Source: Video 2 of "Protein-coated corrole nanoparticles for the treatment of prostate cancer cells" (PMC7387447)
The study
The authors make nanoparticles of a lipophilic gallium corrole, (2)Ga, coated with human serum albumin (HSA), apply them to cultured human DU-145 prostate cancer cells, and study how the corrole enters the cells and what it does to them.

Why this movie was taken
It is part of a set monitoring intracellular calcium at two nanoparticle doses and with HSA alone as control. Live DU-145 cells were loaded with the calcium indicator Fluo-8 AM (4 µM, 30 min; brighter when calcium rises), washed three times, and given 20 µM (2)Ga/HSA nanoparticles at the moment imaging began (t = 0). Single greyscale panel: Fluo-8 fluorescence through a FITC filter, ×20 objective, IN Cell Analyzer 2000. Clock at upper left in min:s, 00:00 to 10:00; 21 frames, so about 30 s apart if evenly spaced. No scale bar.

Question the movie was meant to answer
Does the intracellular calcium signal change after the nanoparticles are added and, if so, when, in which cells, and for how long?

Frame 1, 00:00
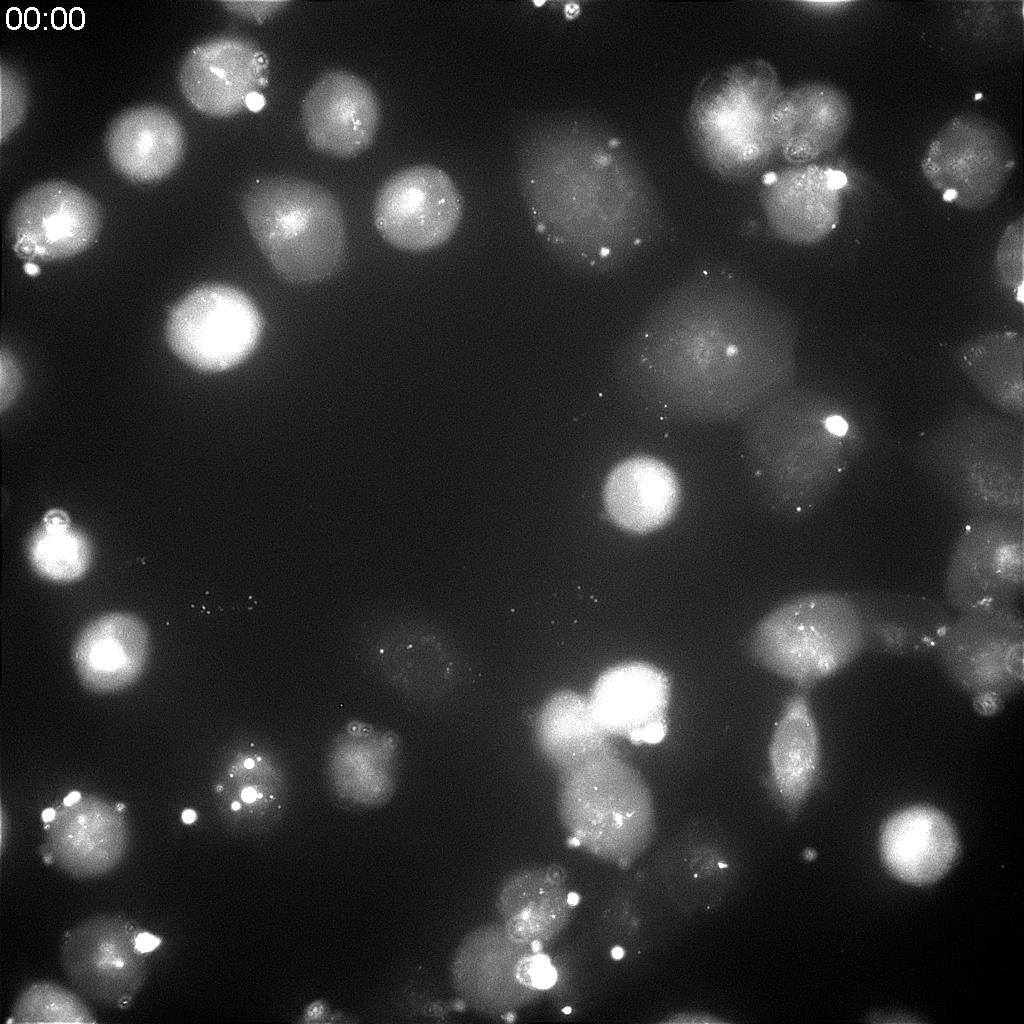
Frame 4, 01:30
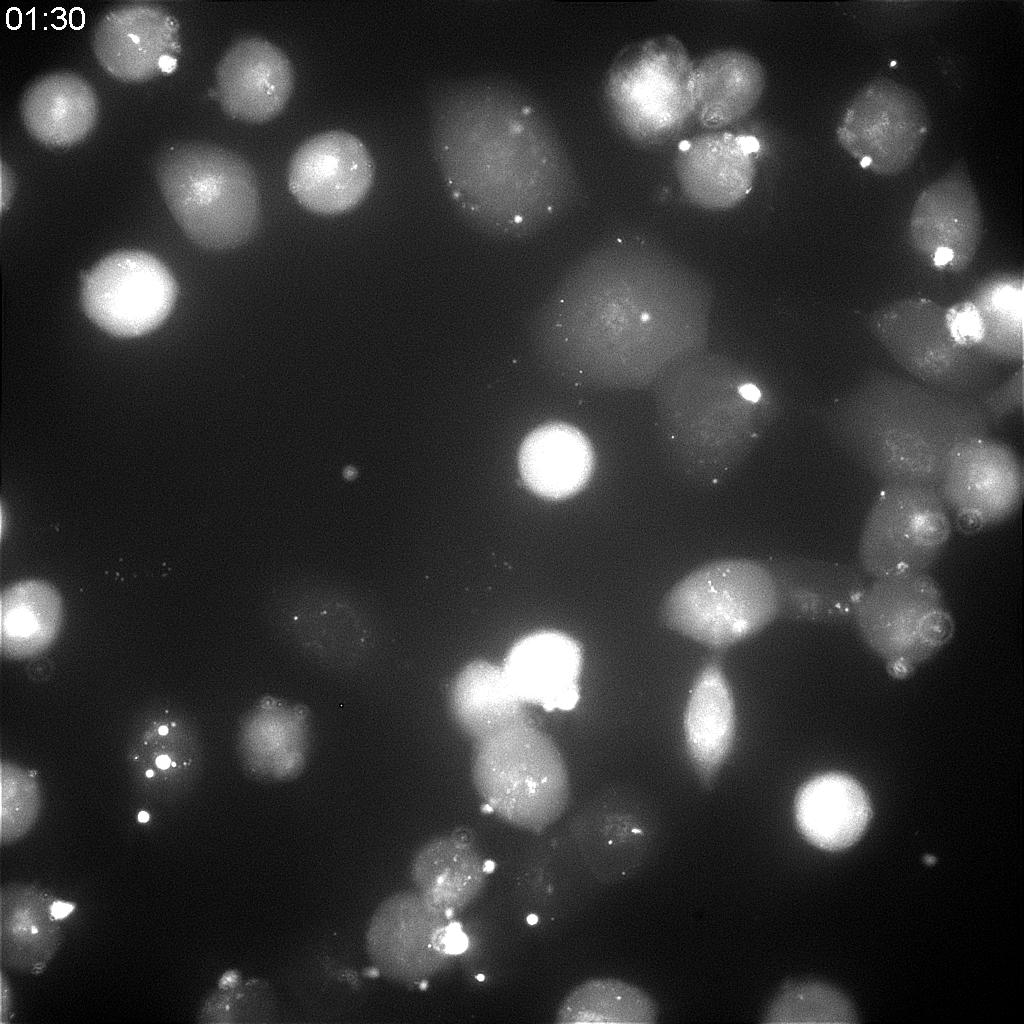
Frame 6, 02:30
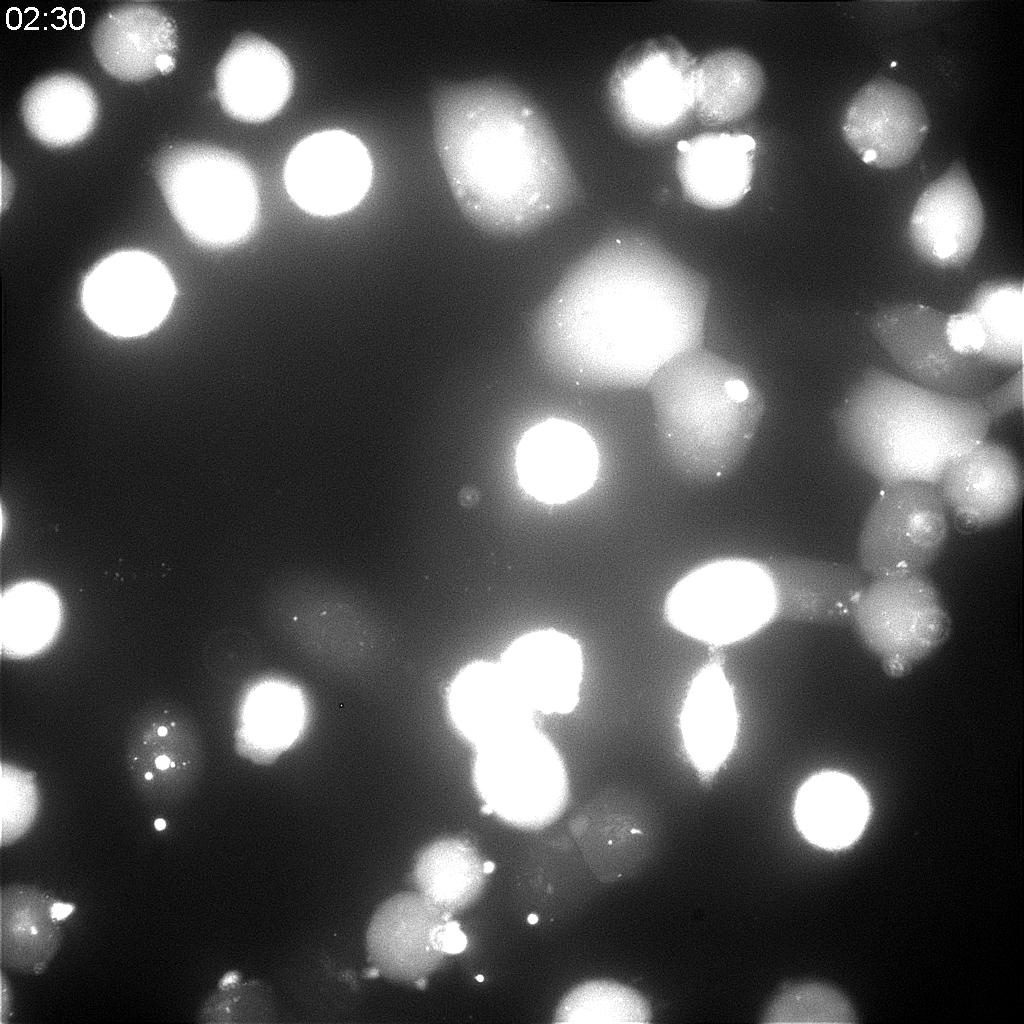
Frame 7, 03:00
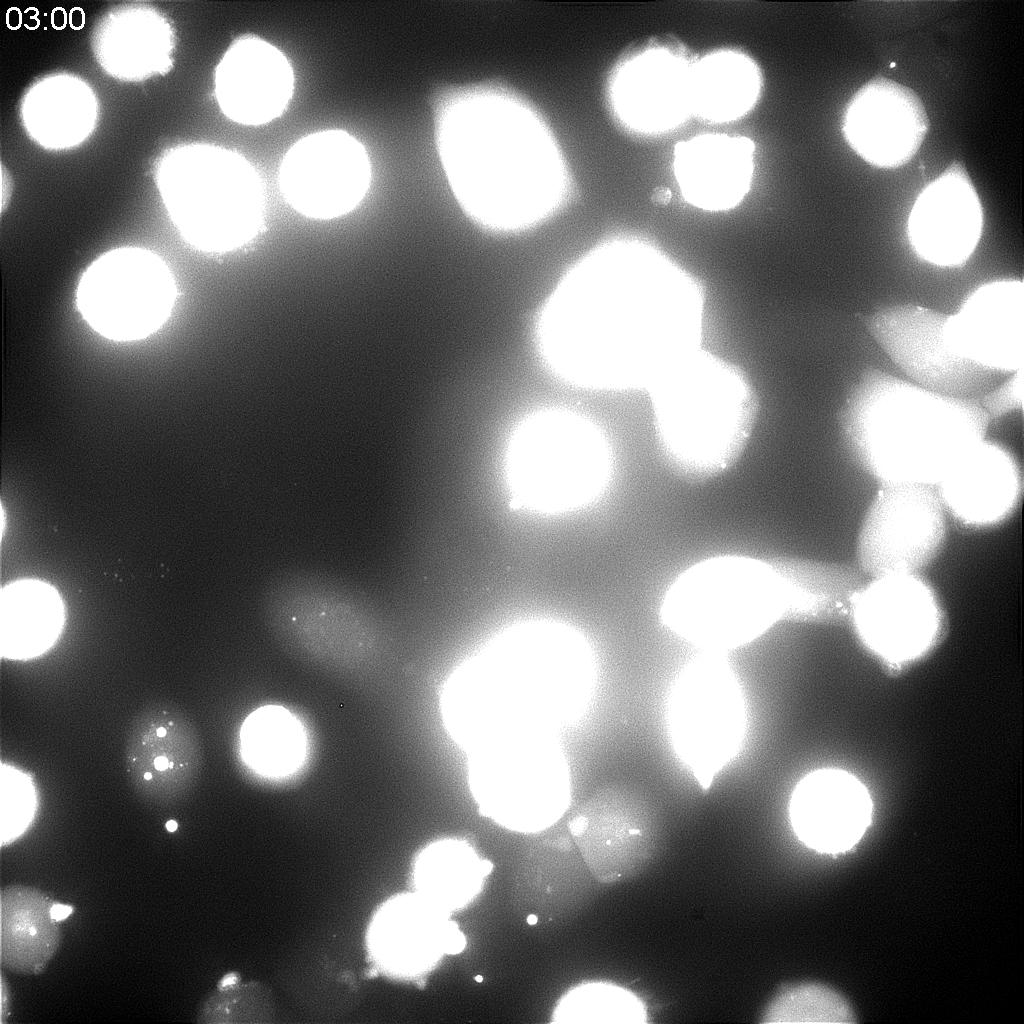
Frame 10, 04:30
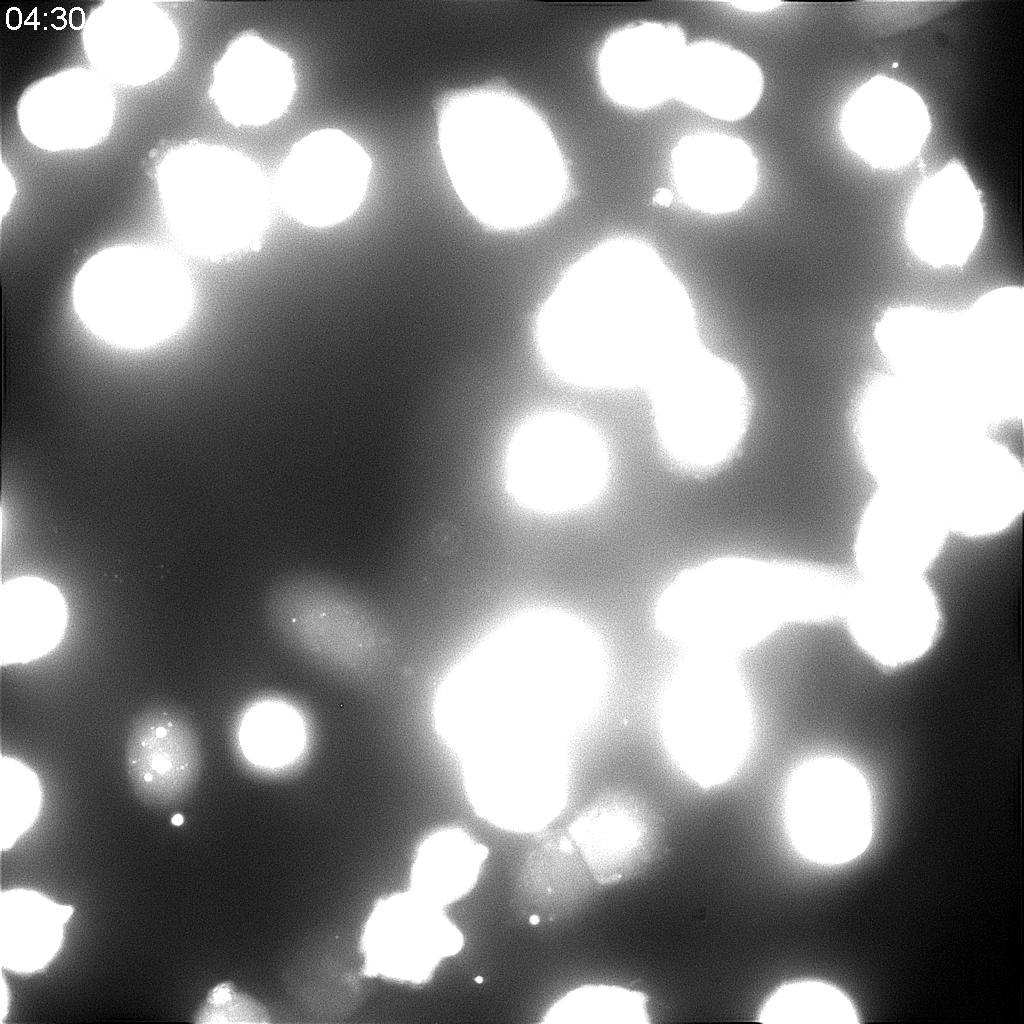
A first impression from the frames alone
Touching cells keep separate calcium clocks, and starting brightness does not predict who goes first. At 02:30 the oval cell is saturated while the thin arm pressed against it is little changed. The dim spread cell of the right-hand cluster has risen strongly while its pointed neighbour and an initially brighter punctate cell just below it have not. All surge 30 to 60 s later. Initially dimmer cells overtake brighter ones, so the order is not only a result of some cells starting nearer saturation. This points to cell-specific thresholds, corrole uptake or calcium clearance, and argues against strong gap-junction coupling.

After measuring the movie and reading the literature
Touching cancer cells raise calcium slightly out of step
In one field of prostate cancer cells given toxic nanoparticles, one dim cell raised its calcium signal about half a minute before all three neighbours it touched, and in the 32 of 40 cells that could be timed starting brightness did not predict when the relative rise began, although it largely decided which cells looked saturated first.

The cause is untested: no per-cell corrole signal, junction blocker or fast imaging accompanies this movie, and no opened movie repeats its condition. What follows concerns one field.

DU-145 cells given 20 uM corrole nanoparticles show a large calcium-dye rise. The first reader claimed that touching cells rise at separate times and that starting brightness does not set the order.

The clearest example holds. At 02:30 one dim spread cell has risen 4- to 5-fold, while 3 of 3 measured neighbours are at 1.2-1.6 times baseline. The readings are almost wholly unsaturated and survive three haze corrections, and two of the neighbours clearly follow one frame later. At both profiled contacts the signal steps down with no slope into the neighbour. The spread cell began dimmer than all three.

The oval-and-arm pair is mostly a display effect. The oval clips at about 1.3 times baseline; the arm, called little changed, has already risen 1.5- to 2-fold. A modest oval lead is possible, but one rim control failed. A third example goes against separateness: two large touching spread cells are nearly level at 02:30.

Brightness strongly predicts which cell saturates first (rho -0.81, 36 of 40), but not when it reaches 1.2 times baseline (rho +0.03, 32 of 40). So the second claim is right after normalisation and wrong as displayed. The eight brightest cells are untimed, and one of them, the spindle, was rising early. 'Separate clocks' overstates it: half of 27 measurable cells reach 1.5 times baseline within 20 s, less than one frame.

Neighbours are no more alike than chance over 22 pairs, but the test would miss weak coupling. A weak vertical trend may reflect uneven delivery. Cell-specific dose, threshold or clearance is an inference; the paper's mean uptake and calcium curves rise at similar times. The gap-junction inference is weak: DU145 expresses connexin 43, and rising calcium can itself close junctions (abstract).

The HSA control lacks the surge. In 1 of 5 opened movies a single cell flashes for one frame while touching cells change little: one related event.

In Fig. 4, Fig. S3 and the passages read, the paper gives means and images, not cell order. The nearest opened paper already describes scattered single-cell timing after nanoparticles. What remains is a modest new case of a known kind.

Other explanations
1. Display ceiling and cell thickness make the order. True for raw order (rho -0.81) and most of the oval/arm contrast (about 85%); unlikely for S (about 10%), which is unsaturated and robust.
2. Haze fakes late rises. It climbs from about 33 to 53-63 by frame 6 but has no sharp edges; the arm's edge step doubles. About 10%.
3. Cells are coupled at rest but rising calcium closes junctions (PMC7014422, abstract only). Untested here; asynchrony does not exclude it. About 30%.
4. Weak coupling masked by strong cell differences: power only 0.29 at 25% averaging. About 35%; overlaps with 3.
5. Uneven delivery after pipetting: y trend p=0.012, uncorrected. About 30% as a contributor; does not explain adjacent S and neighbours.
6. Fast wave between frames: not excluded by 30 s sampling, though N and P1 were still low when S was above 4x. About 10%.
7. Fluo-8 loading, compartment or binding differences: F/F0 is not calcium. About 20% as a contributor.

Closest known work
Nearest opened: PMC6345847 (passages). Same: nanoparticle-exposed cancer cells (A549, Huh7) with scattered single-cell event times, much of the scatter arising in the initiation phase. Differs: lysosome, mitochondria and ROS markers, isolated cells on arrays, no calcium and no contacts. Left as new: one dim cell leading its three contacting neighbours in calcium, and timing unrelated to resting brightness, in one DU-145 field with a corrole.
PMC4387530 (opened, passages): uniform ATP on a confluent urothelial monolayer gives immediate, delayed or absent calcium responses; different cell and stimulus.
PMC7387447 (source, opened): same movie, mean rise only.
PMC4484482 (opened, passages): DU145 expresses Cx43; the dye-transfer method names LNCaP and PC-3, so DU-145 coupling is not settled by it.
PMC6770088 (opened, passages): DU145 can couple to endothelial cells.
Abstract only, not opened: PMC5199124 (cell state sets calcium response to ATP), PMC7014422 (calcium-driven uncoupling), PMC6381154 (corrole/protein nanoparticles).

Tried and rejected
Saturation order as latency: rejected, driven by F0. Rim-pixel recovery of clipped cells: indicative only, one control failed because the cell moved. Neighbour similarity: null, adequate power only for strong coupling. Automatic ratios in other movies: field-level only, since dim objects and drift corrupt some maxima, and the HSA field drifts and loses signal. A floating ringed particle lies beside the Video S3 cell just before its flash: one event, trigger not established. Not run: per-cell uptake against latency (channels are in different fields), per-cell timing in Video S1, blockers.

